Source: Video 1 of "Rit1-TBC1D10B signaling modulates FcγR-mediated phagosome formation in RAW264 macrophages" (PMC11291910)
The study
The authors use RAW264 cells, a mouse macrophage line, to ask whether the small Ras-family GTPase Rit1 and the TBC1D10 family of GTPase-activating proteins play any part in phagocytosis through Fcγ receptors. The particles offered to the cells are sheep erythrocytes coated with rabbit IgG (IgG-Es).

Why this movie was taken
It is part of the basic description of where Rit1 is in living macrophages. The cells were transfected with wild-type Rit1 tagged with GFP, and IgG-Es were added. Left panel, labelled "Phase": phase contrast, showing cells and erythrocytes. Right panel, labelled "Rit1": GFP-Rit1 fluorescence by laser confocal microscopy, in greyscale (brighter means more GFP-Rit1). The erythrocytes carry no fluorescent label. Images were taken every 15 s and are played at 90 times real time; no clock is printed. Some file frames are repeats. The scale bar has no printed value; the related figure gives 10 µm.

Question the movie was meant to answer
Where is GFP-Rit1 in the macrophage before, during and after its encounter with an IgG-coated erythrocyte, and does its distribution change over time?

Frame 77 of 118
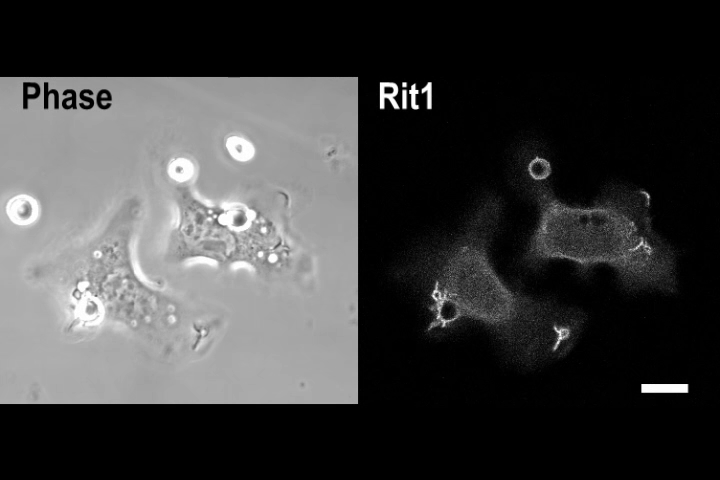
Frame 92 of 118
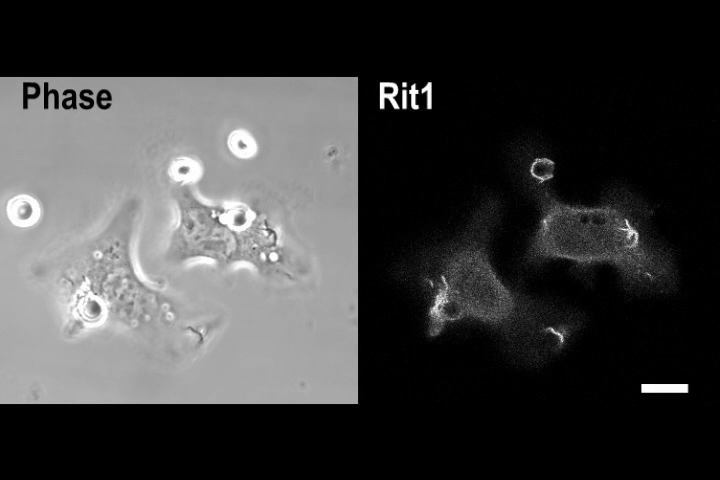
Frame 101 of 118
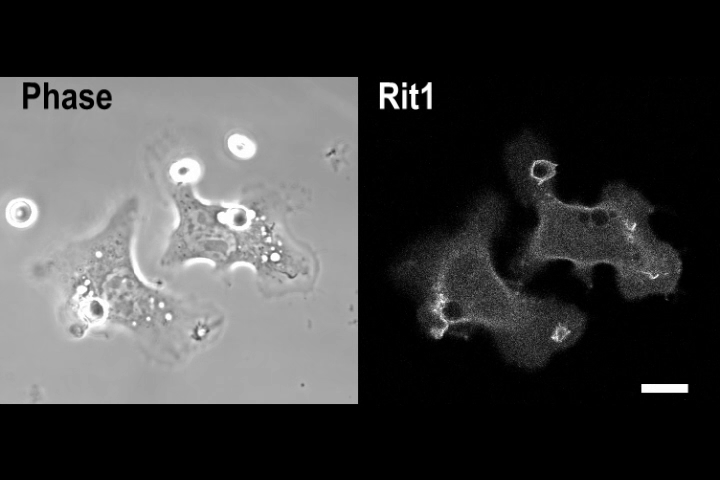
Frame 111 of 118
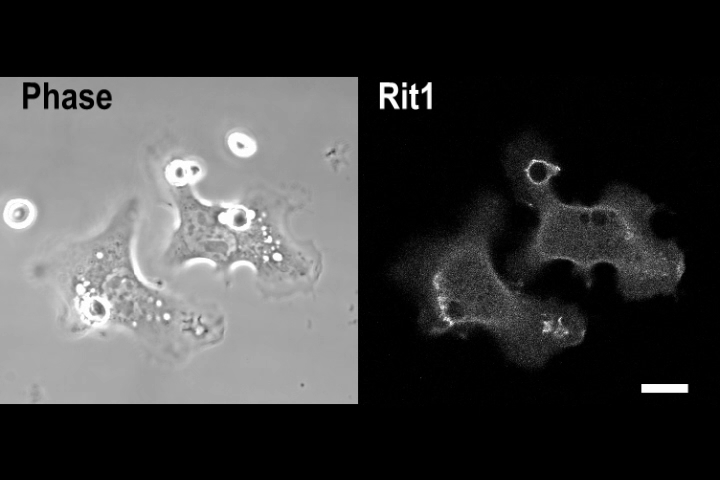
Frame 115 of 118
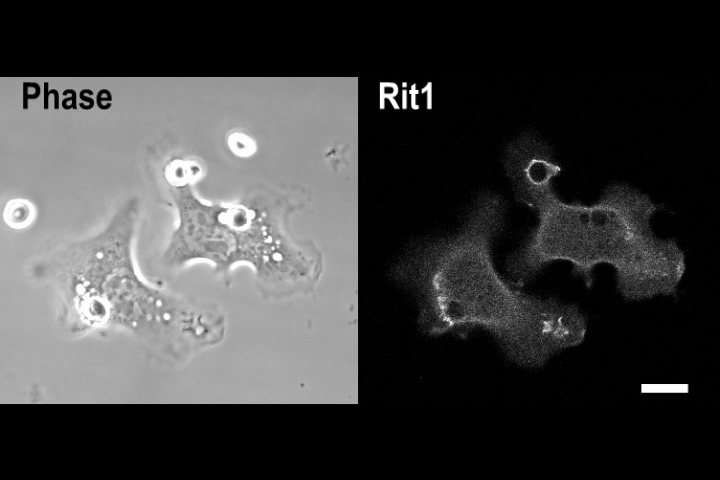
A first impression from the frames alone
GFP-Rit1 disappears from the inner side of a cup that was a complete ring, and does not return. Seen: the ring complete in this plane around frame 53 loses its inner rim to about cytoplasmic level within roughly two 15 s steps (about frames 72-82). Bright folds stay on the outer side, along the cell margin, to the end. When focus later sharpens (frames 101-116) the GFP-excluding hole is crisp but still has no inner rim. Known: in other phagocytes PI(4,5)P2 and PI(3,4,5)P3 are lost from sealed phagosomes, and Rit1 holds membrane through a basic tail. Inference: loss of membrane charge or phosphoinositide at or near closure could release Rit1. A one-sided loss could also mean that release starts at the cup base before the mouth seals.

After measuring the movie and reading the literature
Rit1 leaves the cup's inner wall first
As macrophages swallow antibody-coated red cells, tagged Rit1 faded first from the inward side of the wrapping membrane in two of three tracked events (the third was mixed); the authors already report that Rit1 leaves new phagosomes, and the cause was not tested.

What cannot be settled comes first. These movies have no membrane marker, sealing assay, lipid or charge probe or z-stack, so neither the cause nor the timing relative to closure is tested.

The pixel observation is real for the one erythrocyte described. Its GFP-Rit1 ring is complete in frames 53-72 (117-198, cytosol 62-63). The two upper-right, cell-facing sectors then fall to 69 and 68 in two 15 s steps while outer sectors read 162. Hole depth and radius are unchanged at that moment and the neighbouring cell's cup and margin are stable, so bleaching or scaling is excluded and a focus shift unlikely. Against this, the erythrocyte's phase appearance changes in the same step, and late images are shallower. After frame 87 the bright outer band lies 13-14 px out, beyond the former rim. The proven one-sided state lasts two images.

Does the order repeat? It is clear in 2 of 3 loss events followed: this one and the upper-right erythrocyte of V2, where cell-facing Rit1 halves at steps 20.6-22.7 and outward Rit1 at 27.5-27.7. The V3 event is mixed: base before top, but the right side goes with the base. A further V2 erythrocyte is bare inside when first trackable, so its order is unseen.

Actin was visible only in V2. In the upper-right event base LifeAct halves at 17.7-19.3, 45-60 s before Rit1. At the lower erythrocyte base actin falls from 215/162 to 66/81 while base Rit1 stays put or rises, 45/55 to 92/93. So the lag is not a rule, and loss of actin alone does not release Rit1 there. That cup may not have closed.

The headline is in the source paper. Its text says Rit1 dissociates from nascent and internalized phagosomes, and Fig 2 boxes this very erythrocyte with the inner rim gone at 6 min. The Discussion already proposes phosphoinositides. Figs 3, 6, 9 and 10 were also viewed; Fig 10D times TBC1D10B, not Rit1. Base-first clearance is known for actin and active Rac/Cdc42 on large IgG targets (PMC4634337).

What remains is small: a base-first order for Rit1 in two of three events, and one cup where Rit1 outstays actin. The likely account is that Rit1 joins the familiar base-first dismantling of the cup; lipid or charge loss is plausible, inferred, and untested. Volume imaging with a membrane marker, a PI(4,5)P2 probe and a sealing label would decide.

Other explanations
1. Height or focus shift. For: erythrocyte phase appearance changes in the same step; late images are shallower. Against, at the time of loss: hole depth and radius constant through frame 82, other cup stable, V2 event repeats. No z-stack. About 0.12.
2. One-sidedness is geometry: Rit1 leaves everywhere at once and the outer signal is neighbouring plasma membrane. For: 13-14 px outer peak after frame 87; V3 right side goes with the base. Against: outer peak near 10-11.5 px at frames 77-82; V2 outward rim outlasts the base by 5-7 images. About 0.3.
3. Unfolding of doubled membrane dims the rim without release. Against: single margin membrane (108-110) exceeds cytosol (52-63), while the bare rim does not. Needs a membrane marker. About 0.1.
4. Rit1 is lost because its actin scaffold goes. For: order in V2 upper-right event. Against: V2 lower erythrocyte keeps Rit1 where actin has gone. About 0.2.
5. Bleaching or display scaling: excluded by stable cup, margin and cytosol.

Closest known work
Nearest: PMC11291910 (source, passages and figures opened): same protein, same erythrocyte, same loss; the order around the cup is not stated.
PMC4634337 (Schlam 2015, passages opened): actin and active Rac/Cdc42 biosensor leave the base of large IgG cups while pseudopods advance; internalized phagosomes lack both. Same base-first pattern; differs in molecule and target (8.3 µm beads).
PMC10399989 (passages opened): PI(4,5)P2 depletion linked to base actin disassembly (citing Scott 2005); PI(4,5)P2 and PI(3,4,5)P3 disappear from sealed phagosomes.
PMC4502309 (passages opened): Rab35 and ARF6 leave nascent zymosan phagosomes in RAW264.
PMC13565119 (passages opened): RIT1 tail binds PS and phosphoinositides in vitro.
PMC2171893 (Scott 2005): tried, not available.
Left as new: base-first order for Rit1 (2 of 3 events), and one cup where Rit1 stayed at a base that actin had left.

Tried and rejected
General 45-60 s Rit1-behind-actin lag: withdrawn as a rule after the V2 lower erythrocyte. 'One-sided to the end': rejected, late outer signal lies beyond the rim. V2 upper-left erythrocyte: tracking before about step 11 wandered into cytosol; from 11 on it is bare inside (Rit1 8-20, three interior sectors) with bright margin, so order unknown. V2 lower erythrocyte tracking before about step 16 was off target and ignored. V3 judged by eye first, then measured: mixed. Upper-cell maximum saturated on the panel label; first two upper-cup fits misplaced; mean phase-centre value replaced by dark-core count; last V1 radius fits fail when the hole is shallow.

